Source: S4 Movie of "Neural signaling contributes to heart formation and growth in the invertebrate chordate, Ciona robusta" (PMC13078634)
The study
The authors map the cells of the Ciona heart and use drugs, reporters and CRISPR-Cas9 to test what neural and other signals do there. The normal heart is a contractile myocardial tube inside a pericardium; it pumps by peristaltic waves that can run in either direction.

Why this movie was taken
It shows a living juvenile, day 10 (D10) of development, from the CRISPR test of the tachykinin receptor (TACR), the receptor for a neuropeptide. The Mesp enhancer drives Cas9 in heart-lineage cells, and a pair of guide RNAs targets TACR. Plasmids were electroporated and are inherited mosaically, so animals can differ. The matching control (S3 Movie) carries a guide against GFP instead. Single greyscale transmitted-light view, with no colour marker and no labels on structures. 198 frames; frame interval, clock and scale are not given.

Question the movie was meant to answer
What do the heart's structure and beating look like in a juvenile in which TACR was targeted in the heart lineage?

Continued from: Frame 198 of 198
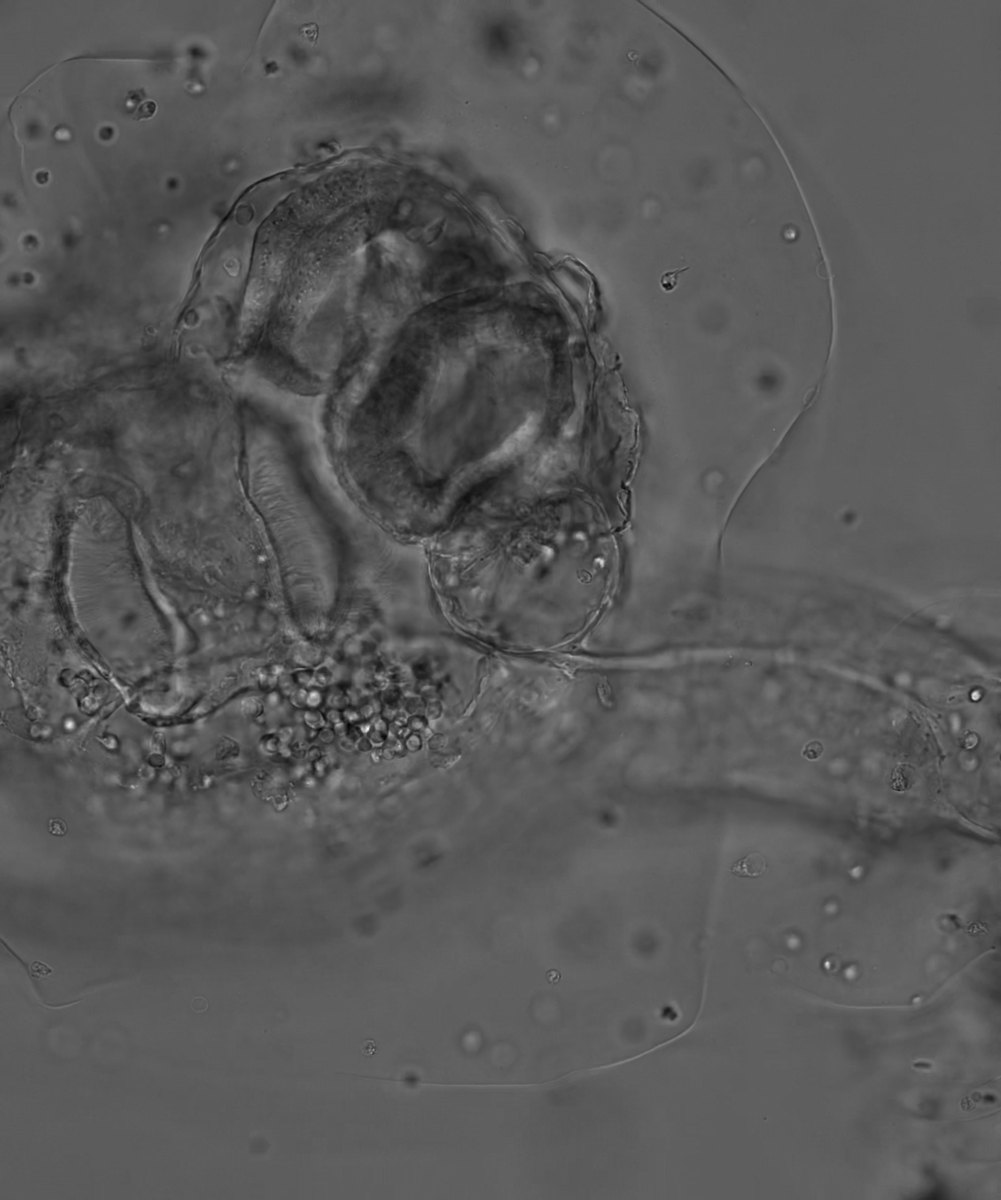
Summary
The Ciona heart normally pumps blood through a one-layered myocardial tube, folded into and joined to the pericardium. In this TACR-targeted juvenile, the presumed pericardium is a rounded sac beside the gut. It holds a gut-side clump, probably myocardium, with strands fanning to the pharynx-side wall. No clock is given, so times are frame numbers.

The tissue contracts from the start (first at frame 4) and about 28 times in all, on average seven frames apart but irregularly, from four to fourteen. Each contraction is over within two or three frames. The fan is the relaxed state. In most contractions the clump moves toward the pharynx-side wall and that wall moves inward, while the opposite wall stays still, so the strands probably shorten actively and then recoil. The longest rest runs from about 184 to 195.

Body-wall squeezes are separate: a strong one at 36, mostly released by 44, and weaker twitches near 9, 13, 68, 86 and 88. The packed cells beside the sac, probably blood cells, stay clustered throughout. I resolved no travelling constriction or driven flow.

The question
The movie answers this partly. The heart tissue beats repeatedly (for example 43, 83, 117, 155, 196), so TACR targeting did not abolish contraction in this animal. Its structure looks abnormal for a myocardial tube: a clump with strands in a roomy sac, with no open lumen visible (frames 1, 148, 198). The matching control (S3) shows a tube wall sweeping across the sac every four or five frames, with cells moving inside. Here I saw only local twitches. The shape resembles the pericardial bubble without a clear tube in the tachykinin-targeted juvenile (S2).

If both movies share a frame rate, beats are also less frequent and less regular here, but the rate is not given. The control also pauses, so single rests are not abnormal. One focal plane could hide a tube. Attributing the phenotype to TACR loss needs more animals and proof of editing, because plasmid inheritance is mosaic.

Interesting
1. Strands span the cavity and pull clump and pericardial wall together in most beats (clear at 83, 117, 124, 196). The strands tend to change a fraction of a frame before the clump, so a short spread of contraction is possible but not resolved. They could be stretched myocardium or abnormal adhesions left by failed tube formation. Confidence is high for the pulling and low for identity. Test: phalloidin and myosin staining with confocal sections, plus high-speed imaging, in edited and control hearts.

2. Rounded bodies come gradually into view in the sac (near the far wall by 50, several by 114) and remain at 198. They hardly move, unlike cells in the control's tube. They could be cells shed into the pericardial cavity, or blood cells; the pericardial body of Ciona contains both (PMC8166686). Confidence is low, since focus changed. Test: a Mesp-lineage reporter with a cell-death stain, and counts against controls.

3. The packed cells beside the sac do not disperse, even after the body squeeze (36–44). The control has a similar cluster, just as still, beside a beating heart, so this is not evidence of stagnant circulation. They are probably resident or adherent cells. Confidence is high that they persist and moderate that this is normal. Test: track injected fluorescent beads to measure flow directly, with controls.

